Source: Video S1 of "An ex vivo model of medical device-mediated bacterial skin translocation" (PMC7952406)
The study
The authors build an ex vivo model of an indwelling device. A piece of pig skin (about 1.5 × 1 × 0.3 cm) stands in a gap of about 3 mm between two soft agar blocks in a six-well plate, with a polyurethane catheter through a punched hole. E. coli are put on the catheter end and adjacent agar on one side (distal); the other side is proximal. The paper does not say which side is up in this view.

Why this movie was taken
To follow bacteria in real time under different interventions. Two plates (Replica 1, Replica 2) hold bioluminescent E. coli XEN14 at 35 °C in an IVIS imager. Colour is luminescence from bacteria, over a grey brightfield image. Wells, labelled on Replica 1 (Replica 2 presumably matches): top, Control (unmodified catheter) and Control no cells (not inoculated); middle, Contact killing (non-eluting antimicrobial catheter) and Drug eluting; bottom, Control+Neomycin (apparently the antibiotic-ointment skin control) and Control no skin. One image per hour, 0 to 74 h, clock printed; no scale bar.

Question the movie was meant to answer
Where does luminescence appear in each well over time, does it reach the other side, and by what route?

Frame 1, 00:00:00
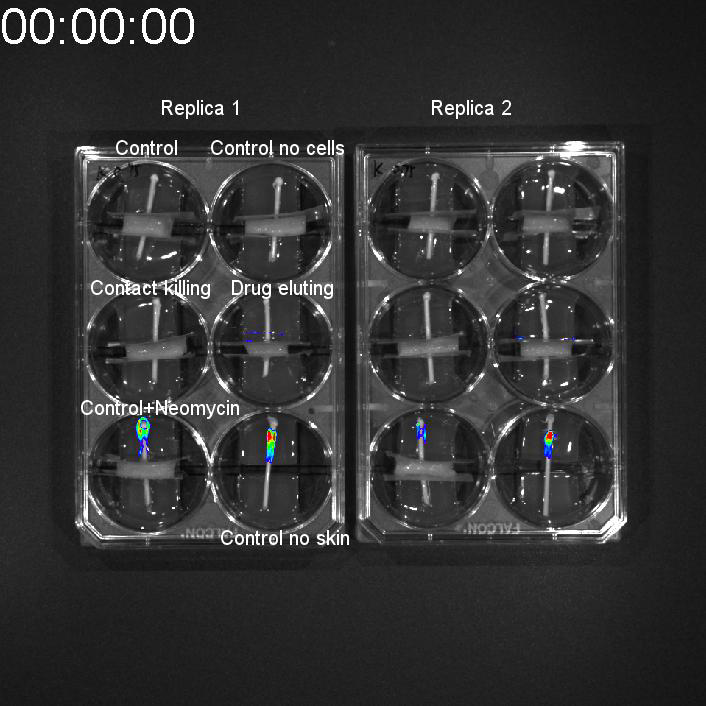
Each well models a catheter exit site: excised pig skin stands as a barrier between two nutrient-bearing agar blocks, and the catheter through it gives bacteria a surface to follow. E. coli XEN14 carries a lux operon, whose luciferase emits light using oxygen and reduced flavin, so the signal reports metabolically active cells, not simply cells present. Bacteria could cross by growing or swimming in the fluid film along the catheter, or by spreading over and around the skin. The antimicrobial catheters challenge the first route, the neomycin ointment the skin, and the no-skin well leaves only the catheter bridging the gap.

At time zero, active bacteria are detectable around one catheter end in the neomycin and no-skin wells of both plates, brightest without skin, which marks that end as probably distal. None shows at the skin or beyond. The Control and contact-killing wells are dark, like the uninoculated well; since Control has no antimicrobial, its inoculum is probably below the display threshold, so darkness in the contact-killing well cannot yet be read as killing. In both drug-eluting wells, faint signal lies near the skin-facing agar edge rather than on the catheter; it could be a few displaced cells or near-threshold background.

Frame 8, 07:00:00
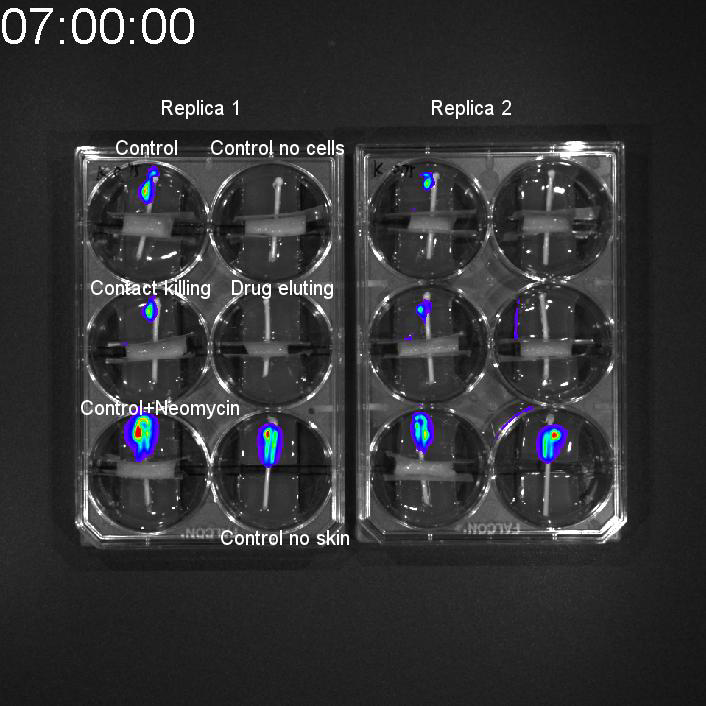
The seeded E. coli are multiplying on the distal agar, but none has visibly crossed. In Control and contact-killing wells of both plates, signal beside the catheter becomes sustained from about 5 h and strengthens through 7 h, as expected if small inocula outgrow the detection limit. Contact-killing wells follow nearly the same schedule as Control, so darkness at time zero was not killing. A non-eluting surface can act only on cells touching it, probably sparing those on the agar.

In neomycin and no-skin wells, signal widens abruptly and together between 1 and 2 h, then draws back without skin by 4 to 5 h. Cells would hardly spread and retreat in step, so this is mostly glow or a change in display sensitivity. The brightest spot moves from the no-skin wells to the Replica 1 neomycin well while only a small area ever tops the scale. Brightness is therefore probably scaled to the brightest cells in each image, and compares wells at one time better than one well over time. Without skin, the population flanks the catheter, suggesting growth in the moist agar–catheter crevice, with little advance toward the gap.

Drug-eluting wells show no growth at the catheter, consistent with diffusing drug suppressing cells on the agar. Their first specks vanish by about 4 h and look more like scattered light than displaced cells, although a streak along the side of the Replica 2 distal block, steady from 5 h, is harder to judge; specks near the skin in other wells remain ambiguous.

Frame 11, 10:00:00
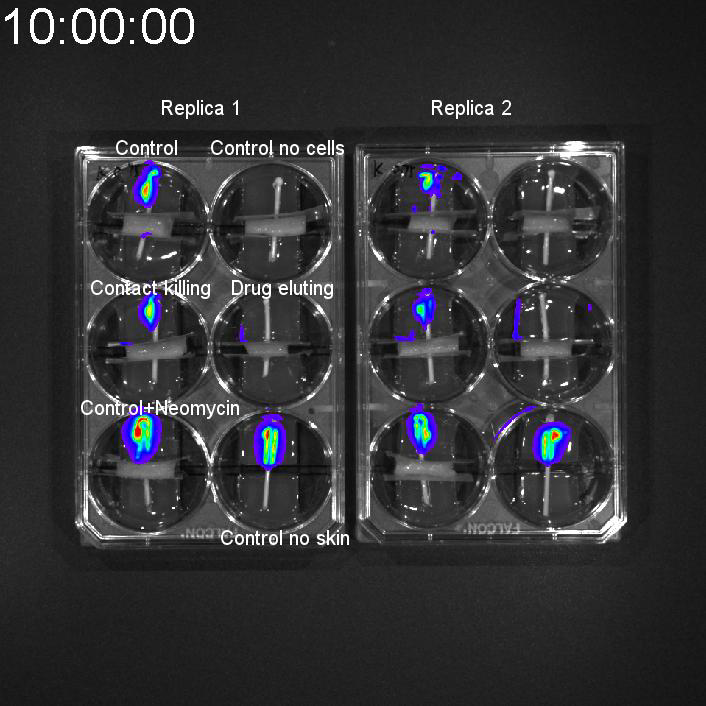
In both Control wells, a small metabolically active E. coli population has probably reached the proximal side. Faint light at the proximal skin edge, where the catheter emerges, is clear by 9 h and persists at 10 h, larger in Replica 1 and only a speck in Replica 2. Light leaking through the catheter is less likely, because the neomycin wells have comparable or brighter distal populations yet show no such spot.

The location favours passage through the punched hole, along the moist skin–catheter interface, although cells inside cannot be seen. The catheter between the distal population and skin stays dark, so the first migrants were probably too sparse to detect until they multiplied. Without skin, the population still stops at the gap, suggesting that skin supplies a wet bridge.

Contact-killing wells show growth around the catheter but no proximal signal. In drug-eluting wells the catheter stays dark; their edge signals now persist, so sparse growth there cannot be excluded, though scatter remains possible.

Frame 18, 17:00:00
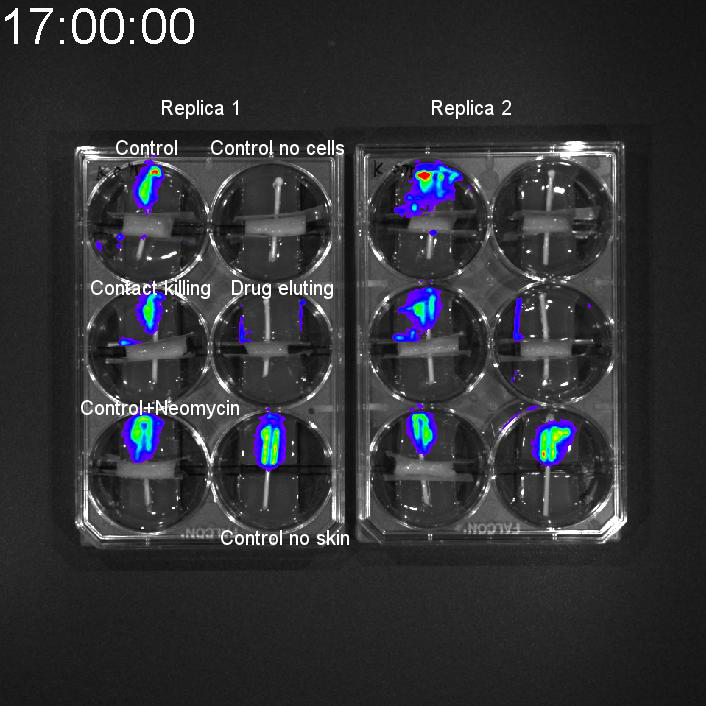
The E. coli are now spreading across the distal agar more than advancing along the catheter. In the Replica 2 Control, growth widens and reaches the skin edge to one side of the catheter, and this population becomes the brightest on either plate. In contact-killing wells, separate populations strengthen where agar meets skin, so those specks were probably growing cells. Neither contact-killing well shows proximal signal.

Control's proximal foothold stays small. Replica 2 keeps its spot at the catheter exit. In Replica 1 the exit spot drops out at about 14 to 16 h and returns at 17 h, while a new focus appears from 14 to 15 h at the end of the skin, roughly 6 mm from the catheter, where the side of the proximal block begins. By 17 h it outshines the exit spot. Its place suggests that some cells went around the skin, so the hole is not the only likely route; a fainter spot on the nearby well wall could be reflected light.

In drug-eluting wells, signal strengthens along the distal block's sides, and at 17 h a speck appears at the proximal block's side in Replica 2, while the catheter stays dark. The uninoculated well shows none, so my scatter reading now looks less likely; survivors growing where drug is most dilute would fit.

Neomycin and no-skin populations dim at their peaks without crossing, but they do so as the Replica 2 Control takes the lead, so on a relative scale this need not be a loss of activity.

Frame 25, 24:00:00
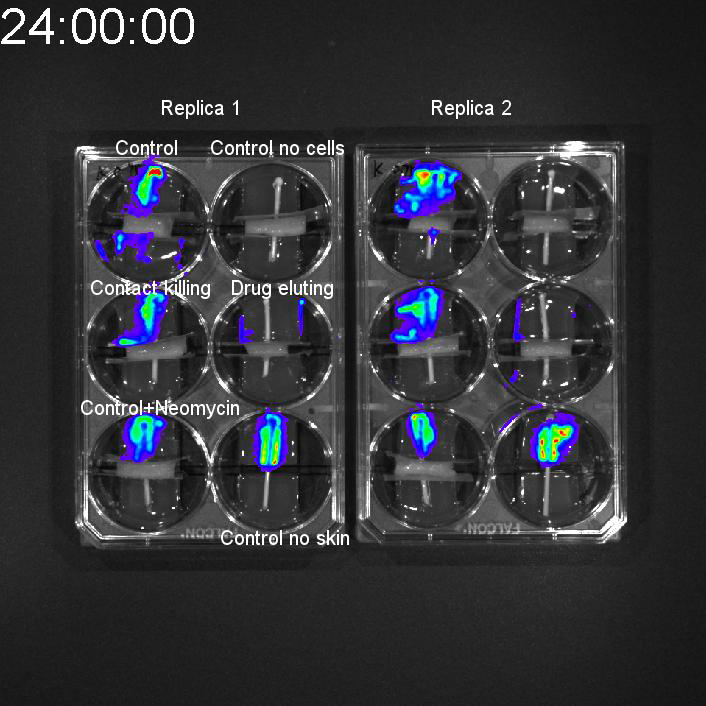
In the Replica 1 Control, *E. coli* are now colonising the proximal side. The focus at the end of the skin lengthens along the proximal block's side, the exit spot widens, and by about 21 h the two join as a patch along the skin's proximal face. The patch then runs along the emerging catheter and reaches its free end by 23 to 24 h, while a fainter streak grows along the block's opposite side. So rapid an expansion suggests motile cells spreading through surface fluid, or sparse populations crossing the detection limit together. The brightest proximal focus is the one at the skin's end, several millimetres from the catheter, so passage around the skin is at least as likely here as passage through the hole, and both may operate. Replica 2's spot stays at the catheter exit and grows only slightly.

Contact-killing populations have joined their skin-edge growth into continuous distal populations, yet none appears proximally; the coating may be blocking the catheter route while sparing the agar.

Drug-eluting catheters remain dark, but the small signal at the Replica 2 proximal block's side has persisted and enlarged since 17 h; it could be cells bypassing the skin, or scatter.

No-skin populations hold their place among the brightest without crossing, so the earlier dimming gives no evidence of lasting depletion; neomycin wells still show no crossing.

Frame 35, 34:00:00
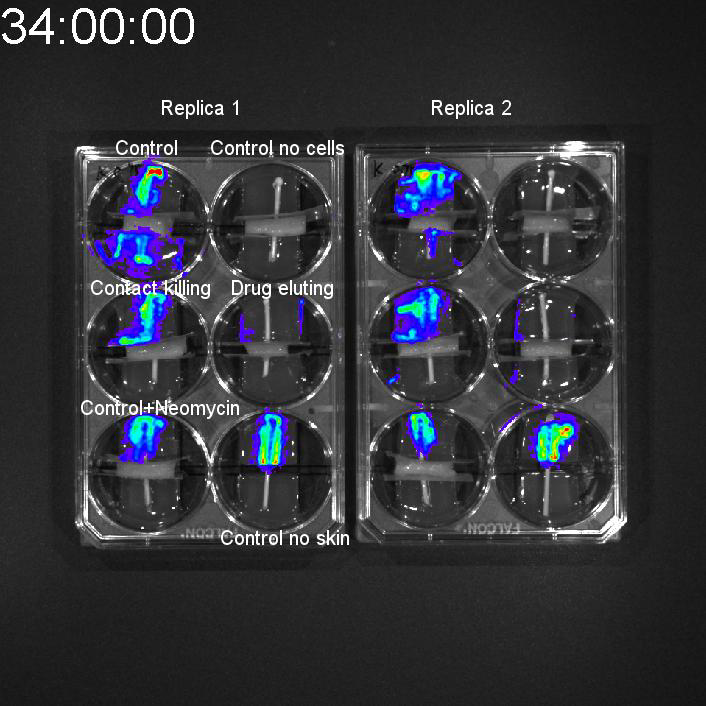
In both Controls, *E. coli* are now colonising the proximal catheter and agar, while their distal populations have nearly stopped expanding. In Replica 2, the foothold at the catheter exit stretches along one side of the catheter to its free end, mostly by 31 h, and also sideways along the skin. This ordered advance favours passage through the hole, then growth or swimming in the moist agar–catheter crevice. From about 28 h a separate small signal persists by the proximal well wall, so a second route around the skin is possible there. In Replica 1, the scattered patches merge, and cells along the catheter and near its tip become the brightest proximal population by 34 h, overtaking the earlier focus at the skin's end. Fresh nutrients probably sustain this growth, but its original route remains unclear.

In the Replica 2 contact-killing well, a proximal signal appears between the block and the well wall at about 25 h, then persists and strengthens. The catheter exit stays dark, so cells probably bypassed the skin, a route a non-eluting coating cannot block.

Drug-eluting wells barely change, with dark catheters. Neomycin and no-skin populations remain active but distal.

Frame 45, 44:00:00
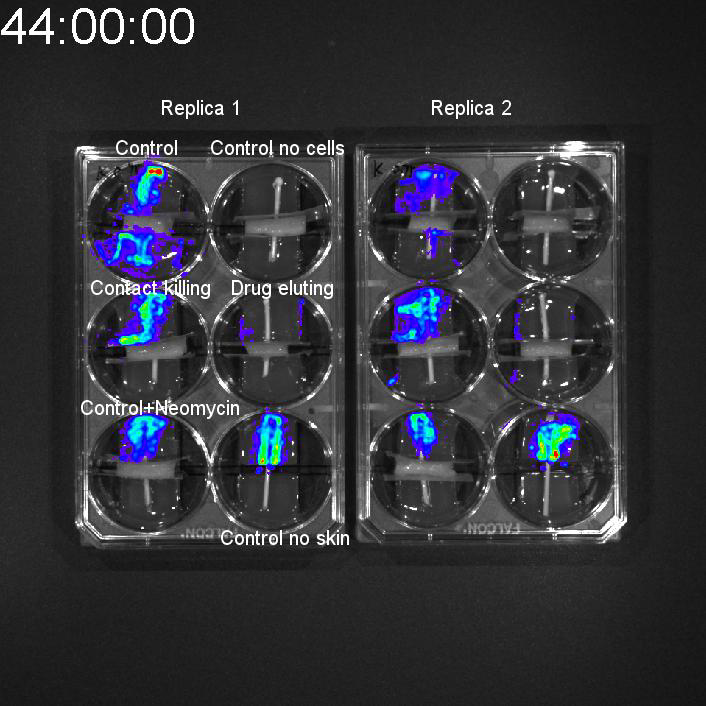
The distal *E. coli* in the Replica 2 Control are losing metabolic activity while their proximal descendants persist. The distal peak fades mainly between about 36 and 39 h and stays low to 44 h, with the area nearest the skin thinning. The contact-killing population on the same plate, about equally bright at 34 h, keeps its level in the same images, so the decline is local and not a change of display scale. It probably reflects nutrient exhaustion, waste or drying; the photograph behind the luminescence is never renewed, so drying cannot be checked. Luciferase needs reducing power and oxygen, so dimming need not mean death. The proximal cells, on agar colonised later, still glow at the exit and along the catheter but advance little.

In the Replica 1 Control, proximal activity shifts from near the catheter tip toward the skin's proximal edge and the side of the block, while the distal population stays bright.

The Replica 2 contact-killing signal near the proximal wall persists without spreading; Replica 1 shows none. Drug-eluting edge signals fragment slightly, giving no sign of outgrowth. In Replica 2 without skin, peak activity moves toward the gap, and small patches lie in the gap in both no-skin wells, but neither these nor the neomycin populations visibly reach the proximal agar.

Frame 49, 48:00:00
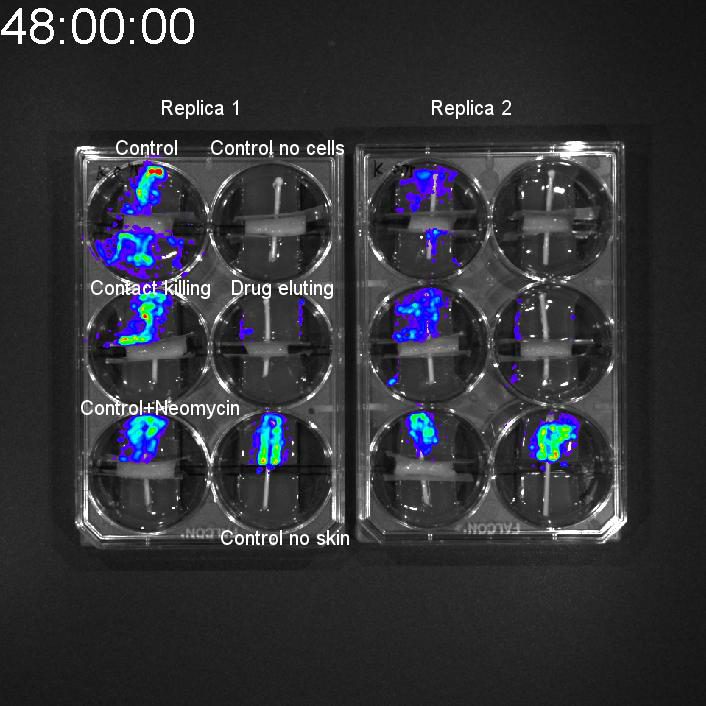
The distal *E. coli* in the Replica 2 contact-killing well are now losing metabolic activity, as those in its Control did several hours earlier. Their peak fades stepwise, most clearly after 46 h, and by 48 h signal is thinning along the catheter near the skin. A coating effect is possible, but the unmodified Control also goes dark along its distal catheter while its remaining population shrinks, so local nutrient exhaustion, low oxygen or drying explains both more simply. Neomycin and no-skin populations on the same plate stay bright, which argues against a plate-wide imaging change.

The cells near the contact-killing well's proximal wall keep glowing without spreading, so this outpost does not closely follow the distal decline. Replica 2 Control's proximal foothold persists at the exit but thins along the catheter. In Replica 1, Control's proximal activity shifts back toward the catheter tip, while contact-killing cells brighten locally but remain distal.

Neomycin populations brighten slightly without crossing. Drug-eluting wells are essentially unchanged, and neither no-skin population reaches the proximal agar.

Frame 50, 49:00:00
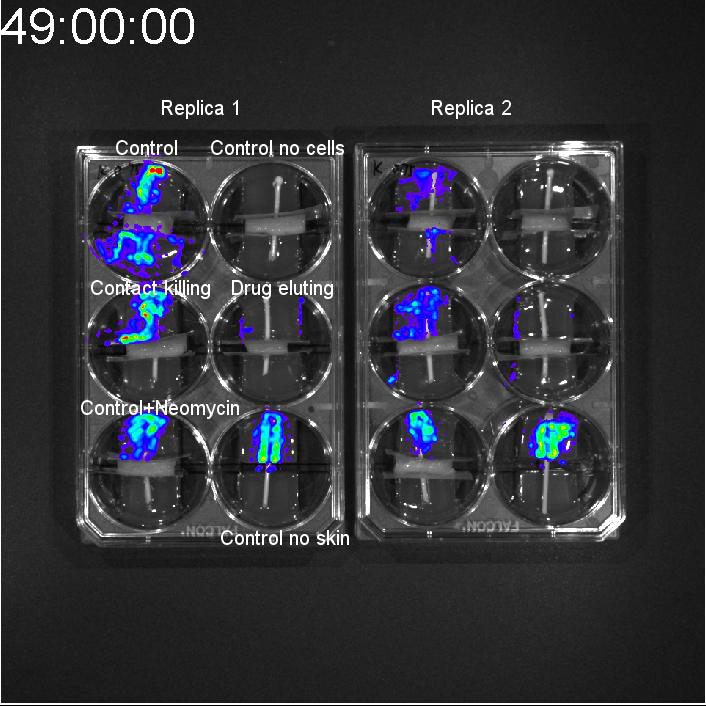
The *E. coli* populations hold their territories over this hour, with no new crossing. This one image is drawn slightly stretched against the others, so the small displacements of plates and luminescence alike are neither migration nor movement of the plates.

In the Replica 2 contact-killing well, the dark stretch along the distal catheter near the skin persists and may be slightly clearer, while cells on the adjoining agar and skin edge still glow. This fits continued local loss of activity, but it cannot separate a surface-killing effect from depletion or drying, since the Control also stays dark along its distal catheter. The outpost near the proximal wall remains active without spreading.

In Replica 2 without skin, the brightest cells beside the gap look a little dimmer, which the redrawn image could itself produce. Both no-skin populations still stop at the gap, with only sparse patches in it, so the catheter alone still provides no visible bridge. Control footholds persist, neomycin populations remain distal, and drug-eluting catheters stay dark.

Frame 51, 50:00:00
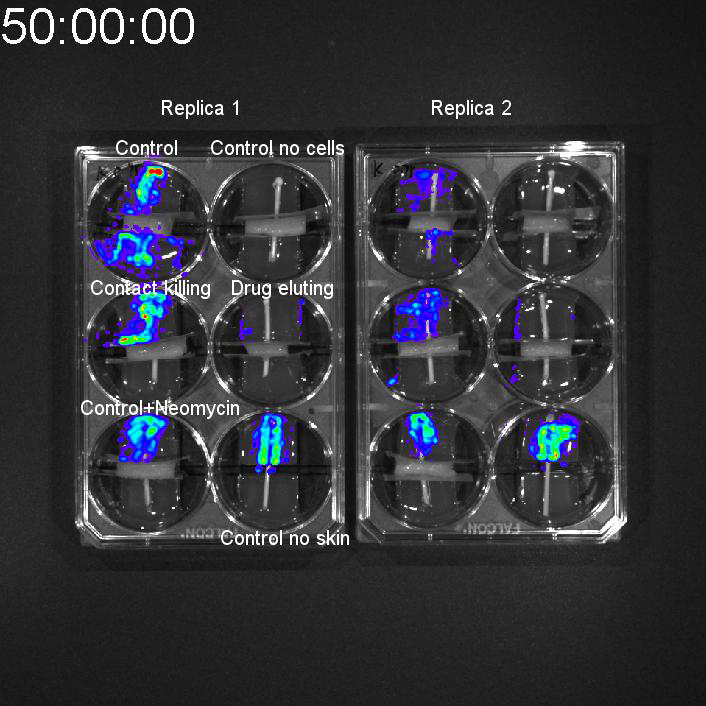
The *E. coli* populations are holding their ground again: over this hour none visibly reaches new agar and none collapses. Without skin in Replica 2, the brightest cells beside the gap look slightly brighter than in the previous, redrawn image, so the dimming I noted there was probably not biological. These cells remain metabolically active right at the agar edge, yet the catheter beyond it stays dark. Lack of active cells therefore does not explain the failure to cross; a missing continuous wet path is more likely.

In the Replica 2 contact-killing well, the distal population stays weak, with the same dark stretch of catheter near the skin and surviving activity on the agar beside it. The outpost by the proximal wall still glows without spreading, so it is persisting but not visibly colonising the proximal catheter. Both Controls keep their proximal footholds, neomycin populations remain distal, and the drug-eluting wells show only their faint edge signals, with no outgrowth toward the catheter.

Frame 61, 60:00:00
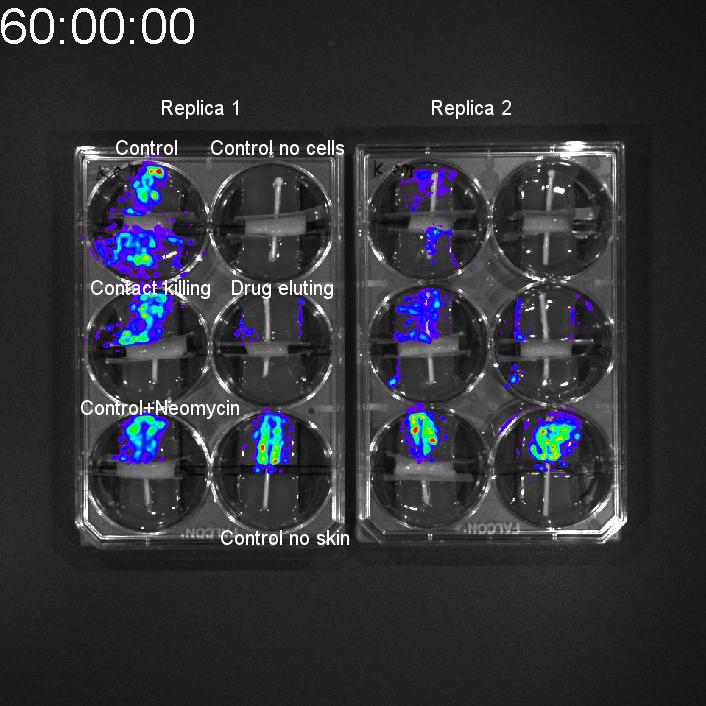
In the Replica 2 contact-killing well, the proximal-wall *E. coli* now extend as a thin active track along the side of the proximal block, up to the level of the skin. The track emerges around 57 to 58 h and persists at 60 h, pointing toward the distal population's corner, but the space beside the skin's end stays dark, as does the catheter exit. This strengthens the case for bypass around the skin, probably in a fluid film at the block's side, without showing a complete path.

In the Replica 1 Control, proximal cells near the catheter tip flare to about the brightest on either plate at 56 to 58 h, then fall back, while the distal peak that had led for many hours weakens. Replica 2 neomycin and Replica 1 no-skin populations gain on it. Most wells also look fainter near 54 h and fuller by 60 h; on a scale set by the brightest cells, that shared dip and rise need not be biology.

The Replica 2 drug-eluting proximal focus is different: it brightens at about 51 h, when most wells look fainter, and stays brighter. Slow growth of survivors there is now likelier than I judged at 44 h, although the catheters stay dark.

Replica 2 Control keeps losing distal activity through 54 h and recovers only partly with the shared rise, while its proximal cells spread slightly along the catheter. Replica 1 contact-killing peaks dim. Replica 2's no-skin well shows small signals in the gap, but no proximal colonisation.

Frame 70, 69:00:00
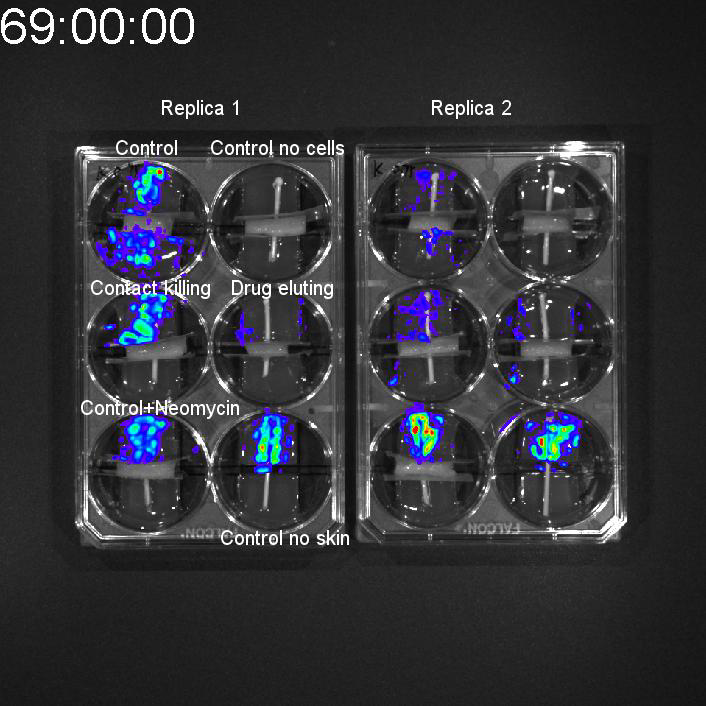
The *E. coli* are mostly holding or losing activity in territory already taken, with no new well colonised proximally. In Replica 2, the Control and contact-killing populations keep fading, probably as local nutrients or moisture run down, although part of this is relative to the neomycin population, which is becoming the brightest. Control's proximal cells thin along the catheter but persist near its exit. Contact-killing cells go dark along nearly the whole distal catheter while agar cells still glow weakly. The track along the proximal block breaks into separate spots and the outpost dims slightly, so the foothold has not visibly spread over the proximal agar.

In the Replica 1 contact-killing well, activity instead strengthens at the skin edge from about 66 h, yet nothing emerges proximally. Replica 2 neomycin cells also remain very active without crossing. Without skin in Replica 1, cells form a small patch at the gap from about 64 h, but the catheter beyond stays dark, consistent with a missing wet bridge.

Most drug-eluting edge signals fluctuate without sustained gain, but the Replica 2 proximal focus stays brighter than before 51 h and somewhat enlarged through 69 h. Persistent sparse growth remains possible there, and scatter is not excluded.

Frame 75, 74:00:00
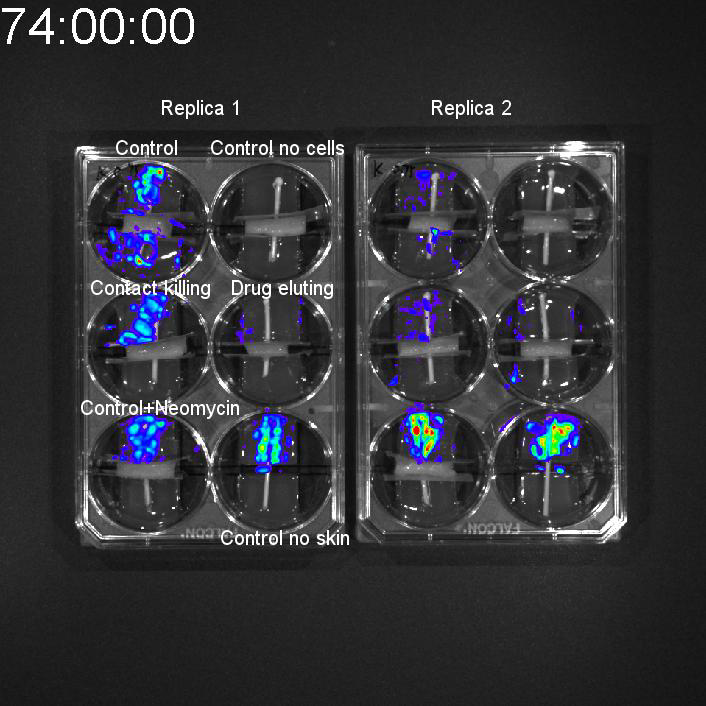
In the Replica 1 Control, the proximal *E. coli* abruptly lose signal beside the emerging catheter, near its free end. Between 71 and 72 h a dark hole opens in the population and persists, leaving a glowing rim with one bright focus. Local depletion could do this, but so sudden and sharply bounded a change more likely reflects drying or a shifting fluid film or bubble that displaced cells. In Replica 2 without skin, a bright patch appears at about 70 to 71 h at the far side of the gap, at or just short of the proximal block's edge, while the distal lobe opposite loses its tip; fluid carrying cells into the gap would fit. The proximal agar and catheter beyond stay dark.

Replica 1 contact-killing cells dim from about 72 h, and the catheter near the skin is dark beside active agar cells, as in Replica 2. Surface killing could contribute, but the unmodified Controls also go dark there, so drying or depletion is enough. Replica 2 Control and contact-killing populations keep thinning, though their proximal footholds survive.

Most drug-eluting edge signals weaken, but the Replica 2 proximal focus persists, so a few survivors beyond the skin cannot be excluded. Replica 2 neomycin cells are now the brightest, without crossing, so some fading elsewhere is relative to them. By 74 h, both Controls are proximally colonised, probably through the hole in Replica 2 and perhaps also around the skin in Replica 1; the contact-killing bypass in Replica 2 is the other likely crossing.

